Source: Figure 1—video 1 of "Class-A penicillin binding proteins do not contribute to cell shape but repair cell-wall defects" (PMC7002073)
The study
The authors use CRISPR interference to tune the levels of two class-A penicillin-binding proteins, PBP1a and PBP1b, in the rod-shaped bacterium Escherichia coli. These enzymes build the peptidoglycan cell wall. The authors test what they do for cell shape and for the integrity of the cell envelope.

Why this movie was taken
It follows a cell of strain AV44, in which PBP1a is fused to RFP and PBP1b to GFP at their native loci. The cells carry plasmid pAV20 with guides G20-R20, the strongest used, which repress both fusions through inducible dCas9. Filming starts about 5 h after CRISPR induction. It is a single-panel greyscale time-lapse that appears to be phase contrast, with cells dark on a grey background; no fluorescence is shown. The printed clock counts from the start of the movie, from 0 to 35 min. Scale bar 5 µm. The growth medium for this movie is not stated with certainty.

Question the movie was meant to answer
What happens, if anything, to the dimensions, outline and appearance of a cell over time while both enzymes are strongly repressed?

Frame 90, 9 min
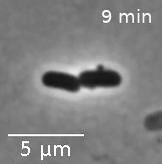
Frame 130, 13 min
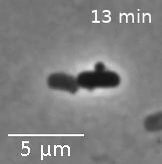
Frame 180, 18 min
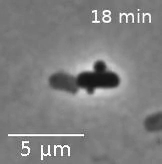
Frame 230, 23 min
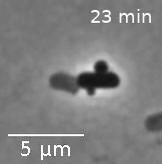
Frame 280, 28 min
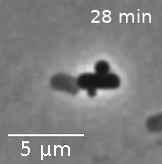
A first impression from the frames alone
A wide bleb on a narrower neck stays sealed for about 24 min. Seen: the bleb appears at 5–6 min, reaches about 0.9 µm, stays round and phase-dark on a narrower neck, and lasts until the burst between 30 and 31 min. From established knowledge: bulges on β-lactam-treated E. coli usually last only minutes unless turgor is lowered, and bare membrane this wide at full turgor would be near its rupture tension. Inference: outer membrane or some new peptidoglycan covers the bleb, turgor has partly fallen, or the narrow neck limits the load. The bleb may act as a safety valve, because the sister without a discrete bleb lysed first.

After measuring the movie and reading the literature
A slow-growing side bleb outlasts 23 minutes
In one E. coli cell short of two wall-building enzymes, a bubble on its side swelled slowly and stayed dark and attached for about 23-25 minutes before the cell burst, longer than the roughly three minutes reported for antibiotic-made bulges, but this is one cell and the movie cannot show why.

What cannot be tested comes first: this is one blebbing cell (1 of 1) in phase contrast, no other movie shows the same lethal repression, and medium and temperature are not stated. The cause of the bleb's persistence is therefore untested.

The bleb itself is real. A bump on the upper side of the right-hand daughter is just visible at 6 min, clear by 7-8 min, and grows to about 0.9 µm. It ends as dark as the cell body, though near the dark limit of the display, and is intact in the last image before the burst between 30 and 31 min. With one image per minute, its lifetime is 23-25 min. It was 0.7 µm or wider only for about the last 13 min. The neck is modestly narrower, perhaps 0.4-0.6 µm from a rough model. A second bleb below persisted from 12-14 min.

The rod lengthened from 2.57 to 2.86 µm between 1 and 7 min, then nearly stopped as the bleb emerged. The upper bleb's final surface, about 2.6 µm², is a third of the rod's, beyond elastic stretch of a lipid membrane (established knowledge), so area must have been supplied. The average rate resembles the rod's earlier 0.15 µm²/min, but bleb growth slowed about threefold late on. That speaks against constant rerouting of growth and leaves a finite membrane reserve open. The favoured explanation is a cytoplasm-filled bulge growing by added membrane.

The first reader's explanations cannot be settled. A large loss of turgor is unlikely: the body shortened 0-4% by different measures, while the lysing sister's pole drew in about 20% of its length. A modest loss, outer membrane support or patchy wall remain open. The neck cannot limit the load if pressure is continuous across it. The safety-valve idea compares one sister with one, and that sister was distorted too.

In the D-cycloserine movie none of four cells inspected kept a dark bleb for more than one image, a minute apart, although pale bulges lasted; drug and strain differ.

The paper reports 'small bulges just before lysis', and Figure 1E pictures this bleb through six panels without stating its lifetime. The nearest opened paper gives about 3 min for cephalexin bulges, or tens of minutes under hyperosmotic shock (PMC8372035). What is left is one unusually slow example of a known kind of lysis; five classic papers could not be opened. Lifetimes across many cells in a stated medium would decide whether it is typical.

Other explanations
1. Partly lowered turgor. FOR: hyperosmotic medium lengthens cephalexin bulge lifetimes from about 3 min to tens of minutes (PMC8372035). AGAINST a large fall: body shortening 0-4% depending on the measure, no narrowing, while the sister's outer pole drew in about 0.5 µm, near 20% of its length, on lysis (part of that could be movement of the ghost). A modest fall remains possible: 0.35.
2. Outer membrane or some new wall shares the load. FOR: bare inner membrane of 0.45 µm radius at 1 atm would carry about 22 mN/m, above usual lytic tension (inference; turgor was not measured). No layer can be seen. 0.35, compatible with the main reading.
3. The neck limits the load. AGAINST: if the bleb is open to the cell, pressure is equal and tension depends on pressure and bleb radius, not neck width. 0.05.
4. Safety valve. AGAINST: one sister against one sister, the other one also distorted outward at its inner end before and as it faded; two blebs did not prevent bursting. 0.07.
5. Medium, temperature or mounting rather than enzyme loss. Neither medium nor temperature of this movie is stated; general methods say M63, the matching figure supplement LB. Not testable here. 0.35, overlapping with 1.
6. Artefact (repeated frames, debris, defocus). Frames are repeated, but the images change each minute and the bleb grows steadily, stays attached and is lost with lysis. <0.02.

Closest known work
Nearest opened: PMC8372035 (Understanding Beta-Lactam-Induced Lysis at the Single-Cell Level, 2021; passages). Same: E. coli bulge, swelling and explosive lysis; lifetimes about 3 min without osmotic shock, tens of minutes with hyperosmotic medium. Differs: cephalexin, 37°C, first bulging in seconds rather than a gradual ramp; no PBP1a/PBP1b repression. Left as new: one 23-25 min bulge, growing slowly from the start, without a stated osmotic protectant, under PBP1a/PBP1b repression.
PMC3060616 (Typas 2010; opened). Same: loss of PBP1A/PBP1B function by Lpo depletion gives lysis with peripheral bulges, often near midcell. Differs: fixed cells, no lifetimes in the passages read.
PMC9111525 (Tol-Pal and cell integrity; opened, early passages only): related lysis defects; no bulge lifetime seen there.
PMC3525771 (Yao 2012), PMC2799840 (Chung 2009), PMC6588734 (Wong and Amir 2019), PMC2592989 (Huang 2008), PMC12380458 (Daly 2011): tried, not in the open collection. Leads only; any could hold comparable slow bulges.

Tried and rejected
Separation of body and bleb by opening merged the two after 19 min; replaced by row widths. The length in a check hits its search limit from 19 min and was not used after 17 min. Circle fits before about 13 min see too little of the circle and were discarded with the negative early area rate; the 8-30 min slope there is contaminated by them and is not relied on. Sister pole values of 40.0 px at 1-5 min are the edge of the search window. 'Neck limits the load' was rejected on mechanics and 'safety valve' as one against one. Eight searches found no published bulge lifetime for this repression. Corrected from my first submission: the D-cycloserine movie has one real image per minute, not one per 10 s, and the growth rate of the bleb is now reported as falling.

